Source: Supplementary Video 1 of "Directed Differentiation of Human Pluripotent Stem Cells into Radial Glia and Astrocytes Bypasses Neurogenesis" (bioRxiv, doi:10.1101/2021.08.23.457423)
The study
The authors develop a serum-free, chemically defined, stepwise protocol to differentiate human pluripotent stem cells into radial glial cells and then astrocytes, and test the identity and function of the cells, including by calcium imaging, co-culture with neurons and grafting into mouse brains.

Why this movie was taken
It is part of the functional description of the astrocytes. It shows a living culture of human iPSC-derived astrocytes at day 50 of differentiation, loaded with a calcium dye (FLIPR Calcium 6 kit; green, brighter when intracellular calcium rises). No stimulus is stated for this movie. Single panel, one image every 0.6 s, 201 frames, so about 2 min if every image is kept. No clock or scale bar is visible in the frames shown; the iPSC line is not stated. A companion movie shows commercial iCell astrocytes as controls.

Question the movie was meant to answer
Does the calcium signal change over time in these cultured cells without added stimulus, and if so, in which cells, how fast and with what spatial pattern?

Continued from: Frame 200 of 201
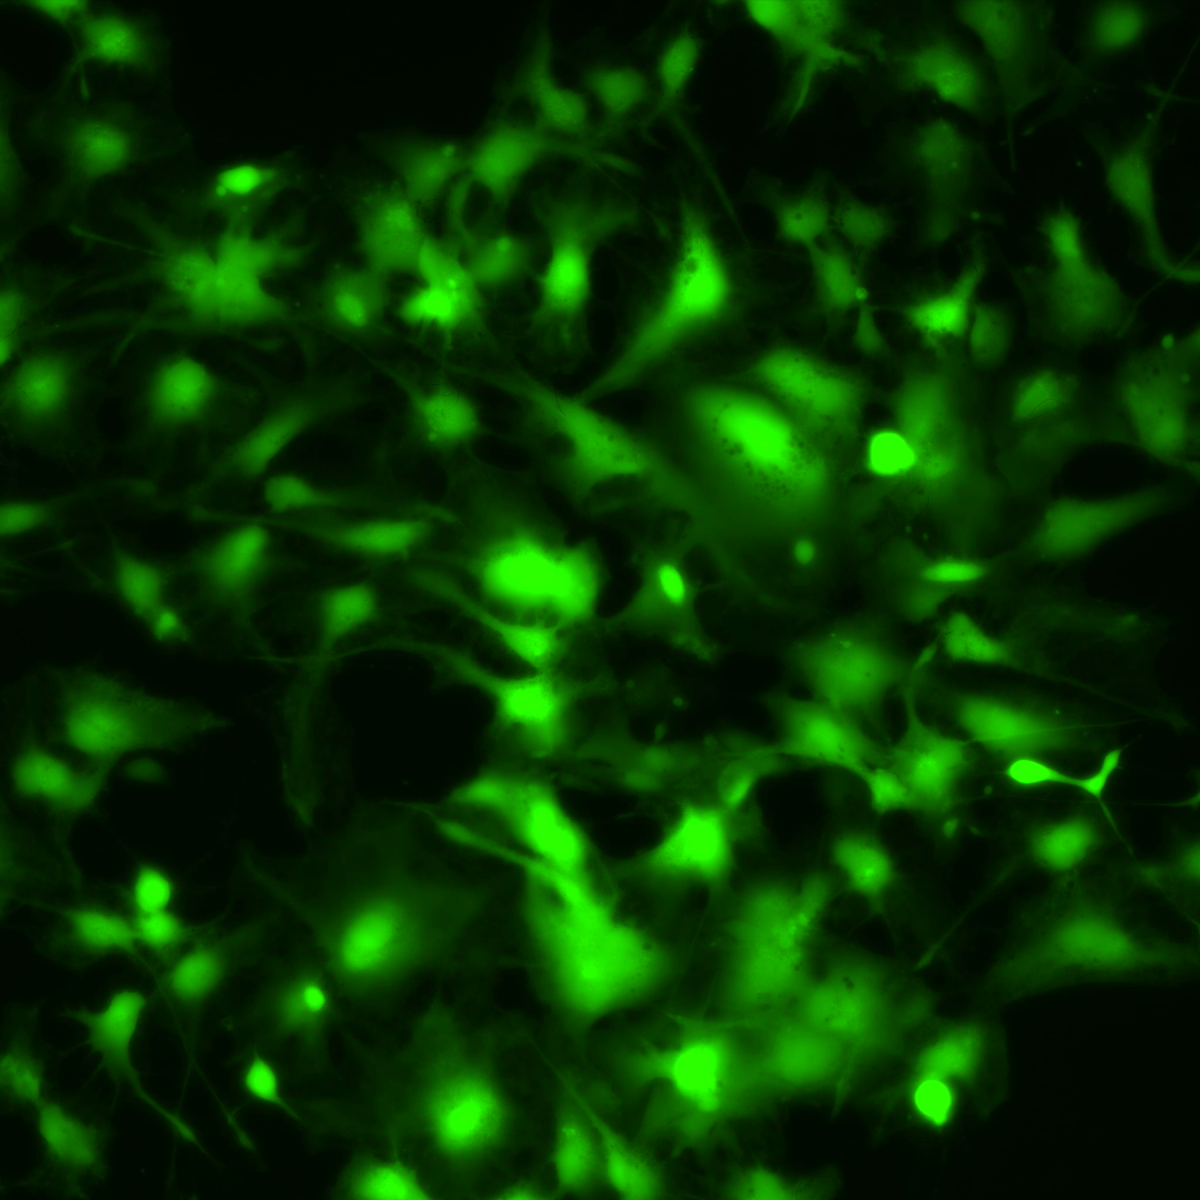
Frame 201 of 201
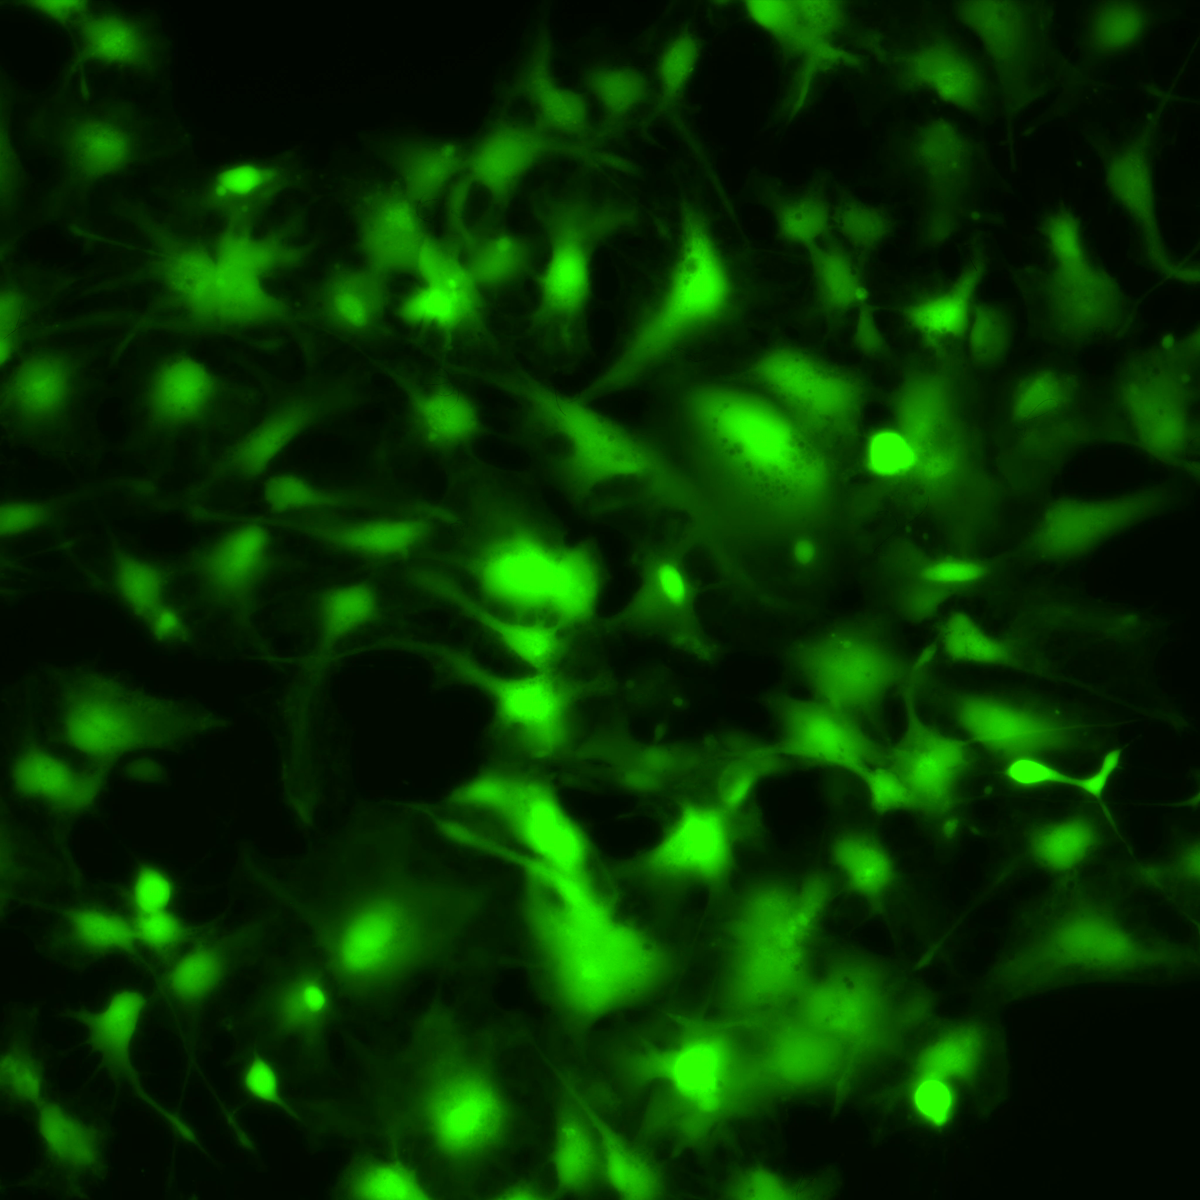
The astrocytes barely change in this last 0.6 s step. The broad lower-central astrocyte stays high and the fading lower-right cluster loses almost nothing, while the elongated cell is still climbing slightly along its upper part. That is expected, because even the fastest rises here take about 6–8 s and elevations last roughly 30–45 s, so a single interval catches almost none of either phase. Changes between adjacent frames are small compared with the earlier rises, which supports reading those as real changes in calcium.

The recording therefore stops with many cells mid-event, and their full durations remain unknown. The movie shows slow, staggered calcium elevations without a stated stimulus, and some recoveries. It does not identify the source: release through IP3 receptors is the likely mechanism from other astrocyte work, but separating it from calcium entry would need store depletion, receptor block or calcium-free medium.

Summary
Most of these iPSC-derived astrocytes raise cytosolic calcium once, slowly and at staggered times, without a stated stimulus. In astrocytes generally, IP3 opens ER calcium channels, calcium feedback amplifies release, and SERCA and plasma-membrane export restore the baseline. Here the cells stayed near rest, dimming slightly together, until the upper cell of a compact left pair began to rise at about 41 s. More cells joined until the end. The triangular cell left of the broad central astrocyte rose at 66–73 s and lost half its rise by about 107 s. The large astrocyte below it saturated at its centre by 77 s and stayed saturated to 120 s. The lower-right cluster rose at about 80–90 s, peaked near 93 s and then faded, while the broad central cell rose around 93 s and remained bright. Rising, sustained and recovering cells therefore coexisted. Onsets were not random in space: near neighbours rose closer together in time than chance predicts. This fits cell-by-cell release under some local coupling or shared influence. No mechanism was tested, so the IP3 route is inferred.

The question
The movie answers the question partly. Yes, the dye signal changes: about 75 of 93 bright cell bodies show a clear rise, in broad, compact and spindle-shaped cells. Frames 1–68 are quiet, frame 138 shows many elevated cells, and frame 201 shows recovery on the left beside new rises in the lower centre. Half-rise times run from 46 to about 116 s, with a median near 79 s. The fastest cells rise in about 6–8 s; many take 10–20 s because of a slow foot. In cells that fell back below half their rise before the end, the elevation lasted about 37 s at half height, usually 29–44 s; bleaching may shorten this slightly. There is no travelling front, but the left and right flanks lead (median near 74 s) and the lower centre follows (near 97 s). Whether neighbours recruit one another remains open, as do rhythm and true peak size, because each cell shows one event, many are unfinished, and bright cells saturate. Cell identity rests on the protocol.

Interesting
First, activity builds up from a quiet start. The companion movie of commercial astrocytes also begins quiet and then shows slow, mostly single rises, so the build-up is not special to this protocol. It could be normal behaviour, arousal after handling, an unstated stimulus or light stress. In a human Müller glial line, 480 nm imaging light itself evoked calcium rises over minutes in nearly all cells (PMC3209432). I am confident of the build-up, not its cause. Vary light dose and record a long dim baseline.

Second, nuclear outlines fade over the first 45 s, before most large rises. In most cells measured the nucleus holds its signal while the cytoplasm dims, so bleaching or loss of dye outside the nucleus, or slight defocus, is the better explanation; only the cell with the patterned nucleus shows a strong early nuclear rise. Test with a nuclear-targeted indicator, a calcium-insensitive dye and focus lock.

Third, neighbours share timing without a visible wave. Several touching cells rise 1–7 s apart, as at the broad central and oval cells, while others differ by 20 s. In mechanically triggered astrocyte waves, gap junctions carry the fast nearby spread and extracellular ATP the slower distant spread (PMC5640625). Similar excitability or an uneven stimulus could also align neighbours. I am fairly sure of the spatial order in this one field, not of coupling. Repeat in many fields, with a scale bar, apyrase, P2 blockers and gap-junction blockers.

